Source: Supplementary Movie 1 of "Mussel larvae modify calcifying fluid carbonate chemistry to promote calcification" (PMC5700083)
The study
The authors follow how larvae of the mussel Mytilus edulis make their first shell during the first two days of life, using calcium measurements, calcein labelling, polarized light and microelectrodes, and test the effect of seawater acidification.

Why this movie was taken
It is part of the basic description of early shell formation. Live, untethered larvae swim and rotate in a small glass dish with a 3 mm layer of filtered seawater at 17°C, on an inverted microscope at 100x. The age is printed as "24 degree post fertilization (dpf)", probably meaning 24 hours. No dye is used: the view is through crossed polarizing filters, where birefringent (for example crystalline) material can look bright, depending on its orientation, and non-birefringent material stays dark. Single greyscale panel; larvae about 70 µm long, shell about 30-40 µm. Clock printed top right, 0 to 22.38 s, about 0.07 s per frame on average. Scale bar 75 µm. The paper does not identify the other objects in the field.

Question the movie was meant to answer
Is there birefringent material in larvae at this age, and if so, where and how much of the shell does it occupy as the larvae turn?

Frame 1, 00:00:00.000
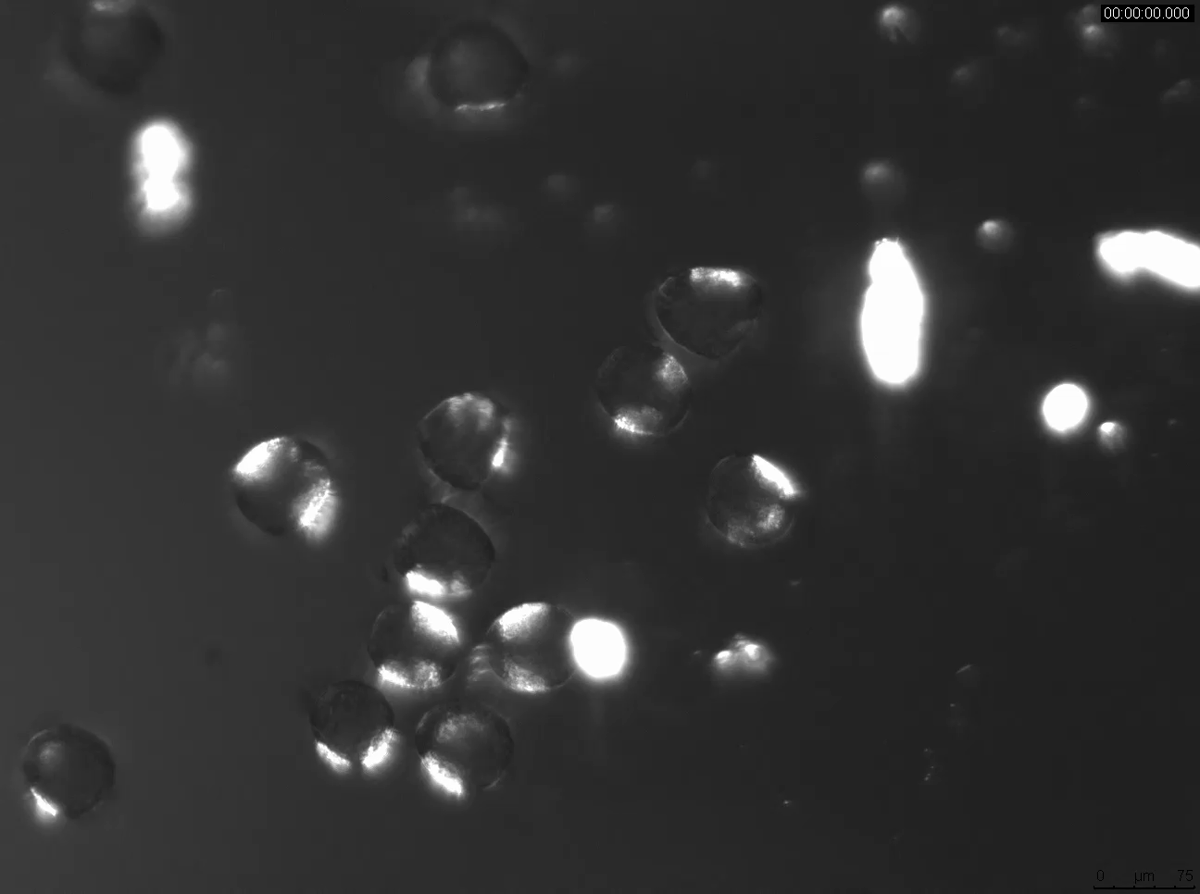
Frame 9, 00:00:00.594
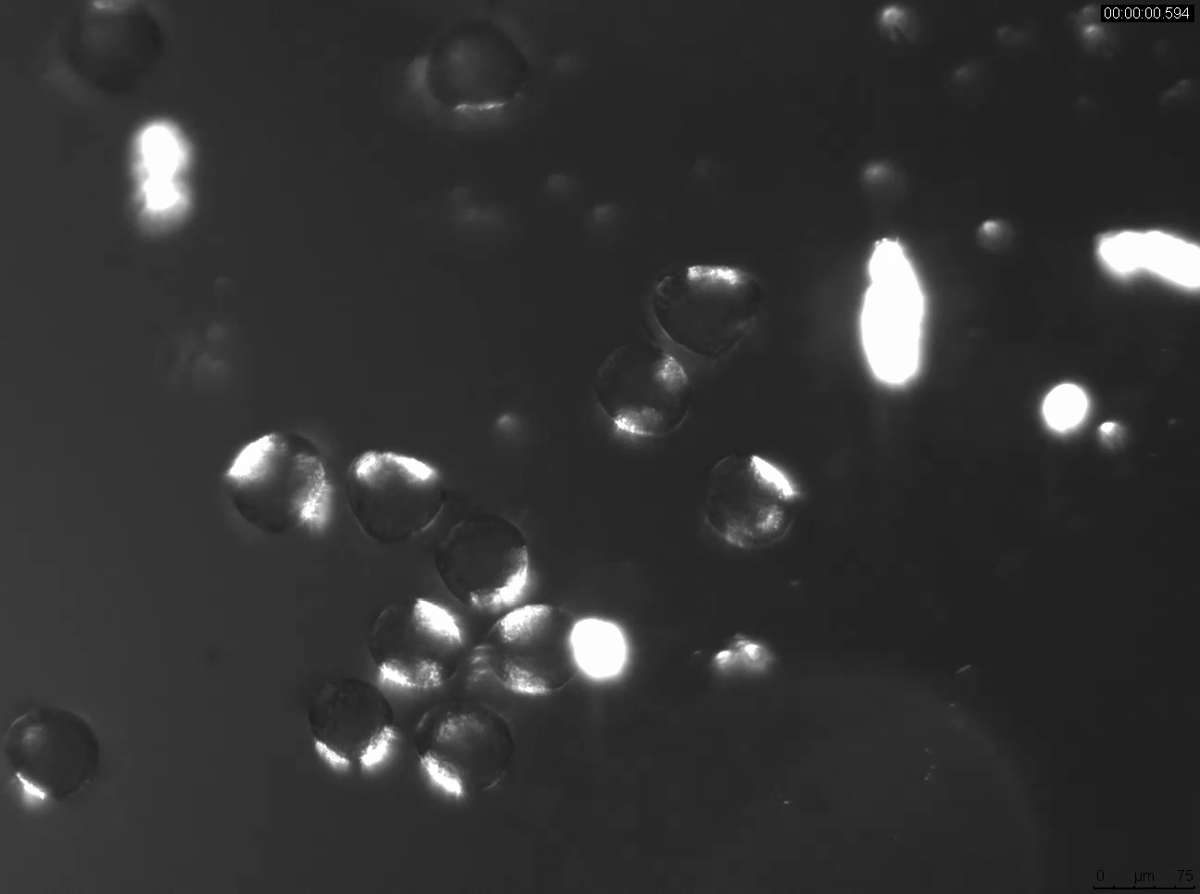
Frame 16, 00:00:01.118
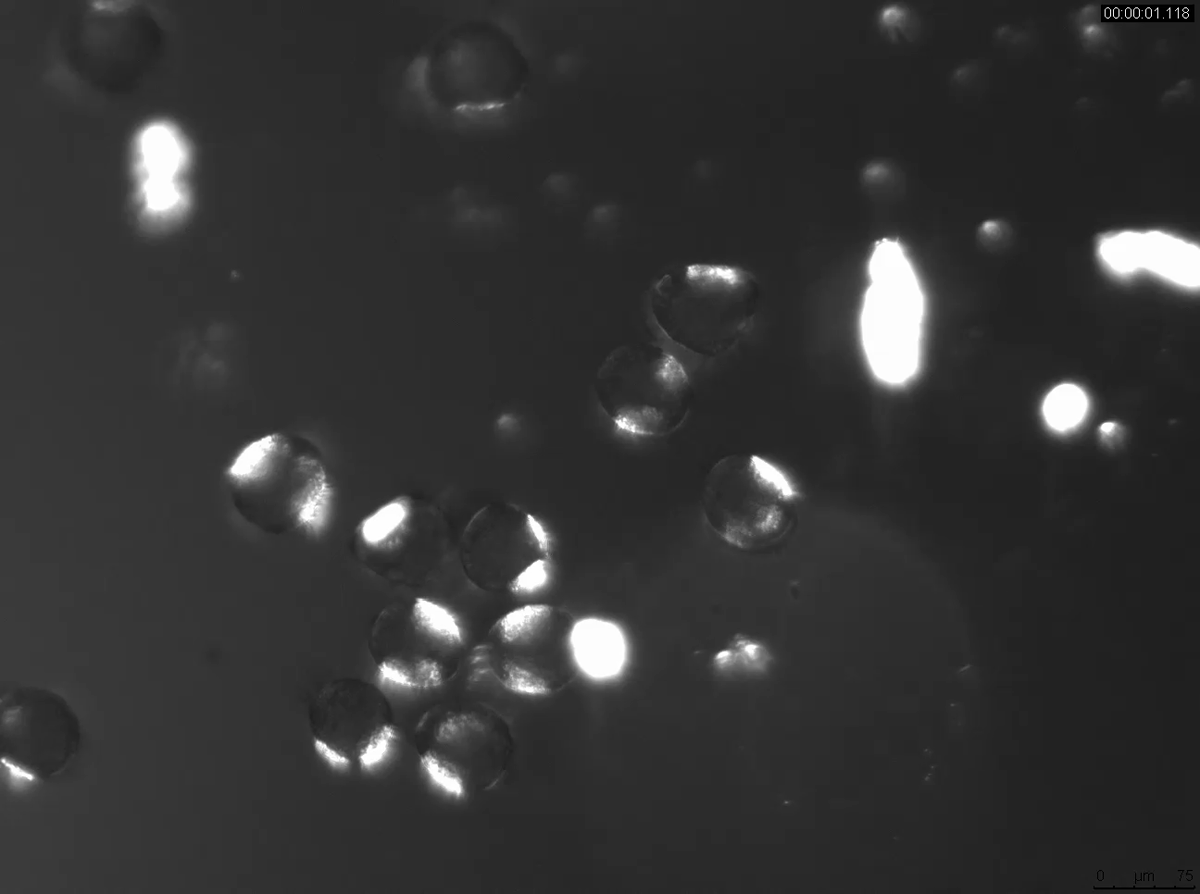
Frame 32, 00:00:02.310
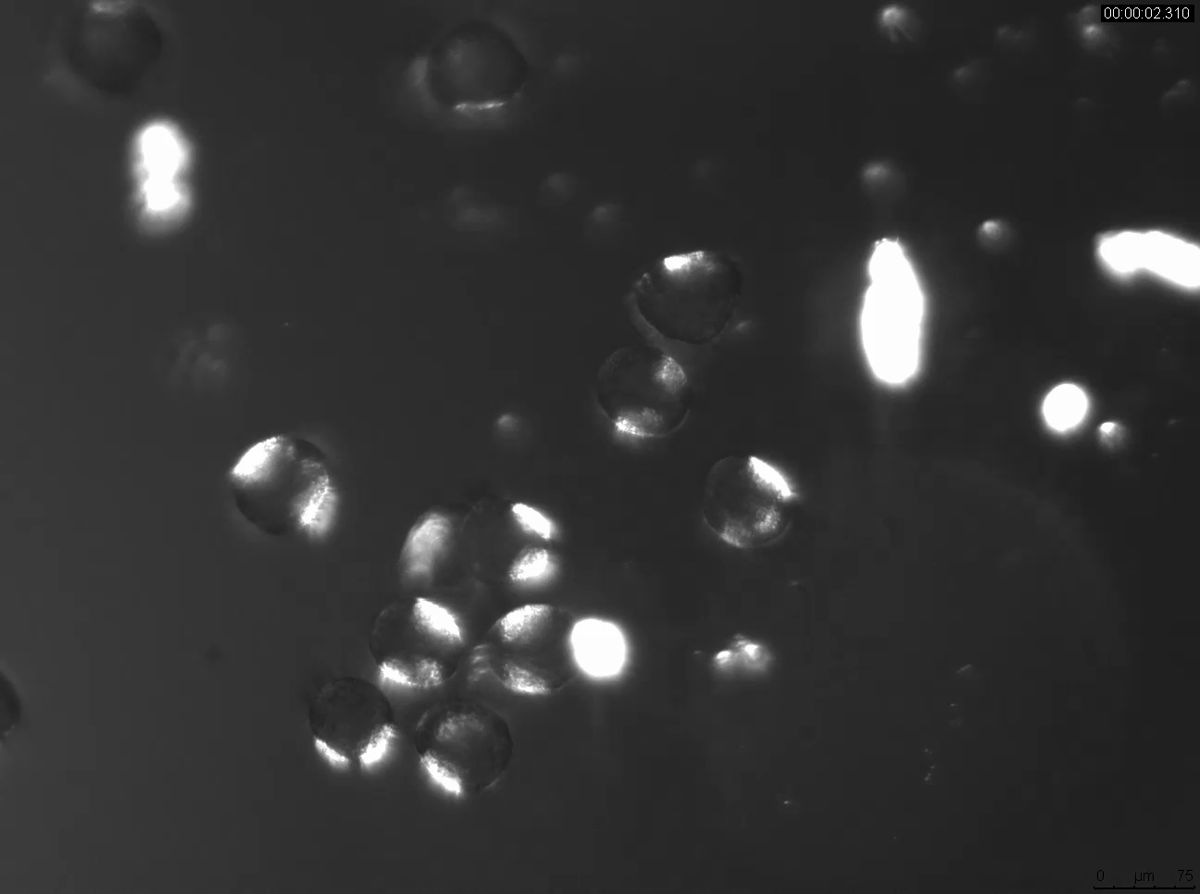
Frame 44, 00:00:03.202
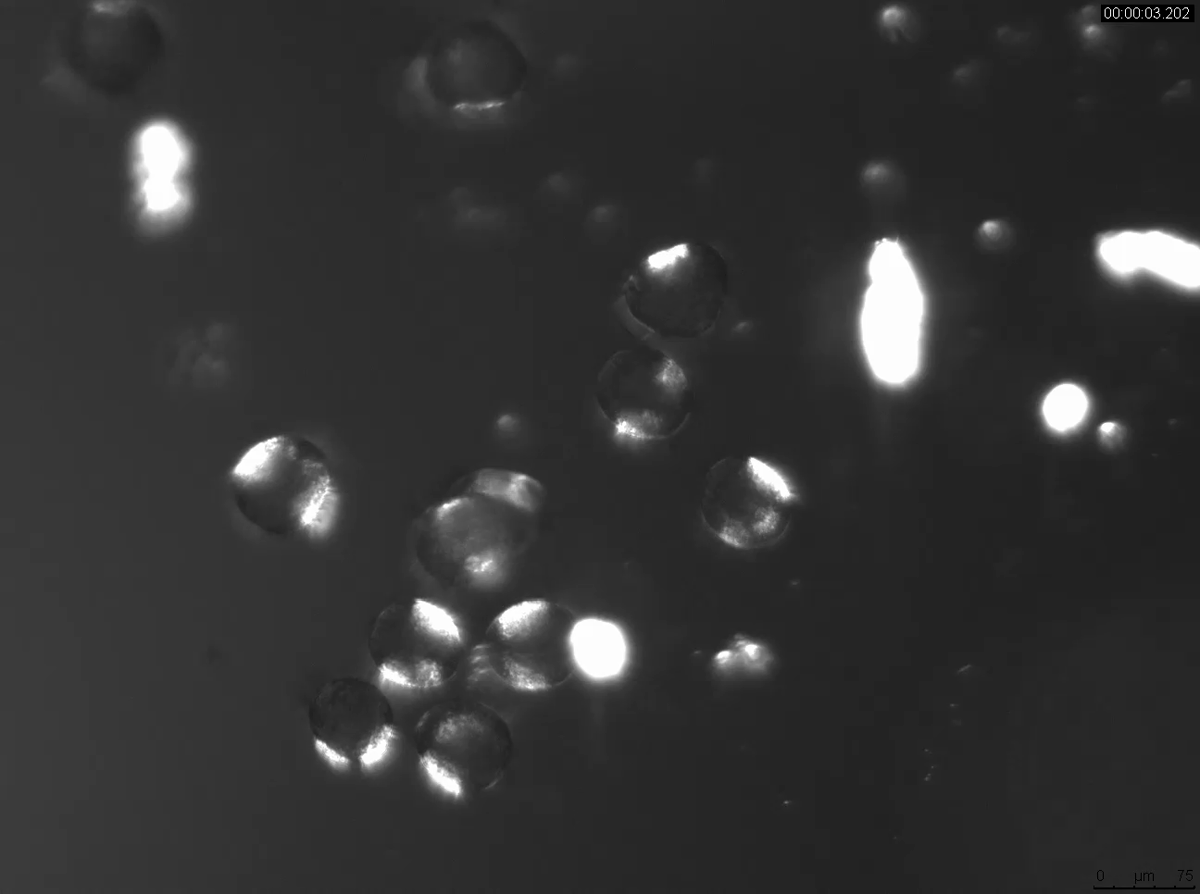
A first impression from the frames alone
Across several larvae, edge streaks tend to be strong when oblique and weak or thin when near horizontal or vertical, hinting at crystals aligned to the local shell edge. Seen: the linked larva's band is broad and beaded while nearly horizontal at the start, then becomes a saturated compact oval as the body pivots to an oblique angle by frame 112. The glider's streak is weakest near vertical, strongest in between, and weakens again near horizontal. Among resting larvae, the saturated bands are mostly oblique, while several near-horizontal edges are thin or grainy. Established: a birefringent element between crossed polarizers is dark when its optical axes match the filter axes and brightest about 45° away. Inference: if the filters lie near horizontal and vertical, crystals share an orientation tied to the local shell edge or surface in different animals. The notes treat extinction larva by larva; a common rule would imply ordered crystal texture in a very young shell. Roll, focus and saturation are confounders and the sample is small.

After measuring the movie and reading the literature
Young mussel shell streaks brighten when edges slant
In five turning mussel larvae about a day old, filmed between crossed polarizers, shell edges tend to be dim when near horizontal or vertical and bright when slanted, which suggests, but does not prove, that the first shell crystals share an orientation tied to the local shell surface.

What could not be tested comes first: the filter axes are not stated, the larvae roll freely, and no compensator or mineral identification is available. The cause is therefore inferred; only the brightness pattern is seen.

Larvae about a day old carry two thin, newly mineralized valves. Seen from its edge between crossed polarizers, a valve is a bright streak. The reader proposed that streaks are bright when slanted and dim when level or upright. Five turning larvae could be measured. One, the glider, covers a complete cycle: dim when upright, about three times brighter near 141°, dim again near level. The sin²2θ law fits with R2 0.97-0.98, the best repeat is close to 90°, and pixels that are not saturated give the same result. The linked larva covers half a cycle, dimmest near 0-5° and brightest near 40°, and shares an offset of about 4°. In the late larva one valve brightens about eightfold as its edge tilts, though it may also be rolling into view. In the two paired swimmers, light peaks at 45° and 42°, and 12 of 15 dark gaps lie near the axes. Isolated static objects stay constant, so the lamp did not change.

Several results speak against a clean rule. My first test on the paired swimmers had the opposite sign; it had merged lobes on either side of a gap, and I changed it after seeing that. The linked larva's unsaturated median gives an offset of 34°, and its trend could nearly be a drift in time. Among 12 larvae in the first frame, 10 peak at 45-64°, but the average is 57° and a two-fold bias is also present. The late larva's dark gap is not fixed. Beads stay lit at the minima, so any order is imperfect.

The simplest explanation is that crystals in each valve share an optical direction tied to the local shell surface. Whether it points through or along the shell cannot be told.

The paper says the whole shell is birefringent and shows slanted bright streaks in Fig. 1i, without comment on orientation. Figs. 2 and 5 and the supplements add nothing on this. Ordered crystals in larval mussel shells are already described: five-day larvae of a sister species show a dark cross, while two-day larvae were almost non-birefringent. What is left as new is the early age, in the larvae of one movie. Fixed larvae, known axes, unsaturated exposure and a compensator would settle it.

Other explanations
1) Roll changing how edge-on the valve is (about 0.12 as main cause; a likely contributor). For: larvae roll, the glider's interior spot turned less than its streak by eye, and the late larva's right valve may be coming into view. Against: the glider streak's core length is nearly constant and it dims at both ends of the turn. Not separately tested.
2) Focus or lamp change (under 0.02): isolated static objects constant; the dim streak is sharp. Some B and C frames are defocused.
3) Depolarization at curved surfaces, which also makes a cross (about 0.03). Against: shell-free rims mostly at most about 15 grey levels, against about 80-180 for nearly all shell patches.
4) Dark gap as the space between valves or the uncalcified hinge (about 0.5 for the late larva's gap): it moved 12-16° while the outer border moved over 30°. In B and C gaps sit near the axes, but each valve pair also has a real gap.
5) Birefringent organic cover and not mineral (about 0.05). Against: birefringence is dated to 21-22 h, at the calcium rise, while organic cover extends 3-5 µm beyond the mineral at 27 h. Not tested here.

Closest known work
Nearest: PMC2241824 (opened), live Mytilus galloprovincialis larvae between crossed polarizers. Five-day larvae show 'the characteristic dark cross', read as radial arrangement of aragonite crystals, citing Schmidt 1924. Same: genus, method, inference of ordered texture from extinction. Differs: 5 days, not 24 h; flat valves, not edge-on turning ones; almost no birefringence at 2 days. Left as new: only the early age and the edge-angle dependence while turning. PMC5700083 (source, opened): same animals, birefringence only. PMC6662379 (opened): M. edulis, first birefringence at the hinge area at 24-25 h; no orientation in the passage returned. PMC5396886 (opened): no polarized-light match. PMC5627105 (abstract only): adult giant clam, aragonite c-axes radial to the shell surface by EBSD. Searches 11, 12, 18, 19, 21, 22, 26, 27, 30 gave no larval texture paper at 24 h; paywalled larval crystallography was not reachable.

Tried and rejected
First patch-level test on the paired swimmers: opposite sign (rho -0.71); rejected after the fact because two lobes were merged, replaced by lobes and gaps. Linked larva's unsaturated median (33.7°), 90th percentile (-14°) and halo (-15°) do not share the common offset; the median is affected by the broad dim part of the patch (inference). Halo as proxy failed in the glider (R2 0.32). Resting-field test too weak to be main evidence. Glider shift null not decisive. Fixed extinction brush in the late larva only partly supported. Automated tracking of the pair failed; centres were then placed by hand. Fig. 1i judged by eye only.

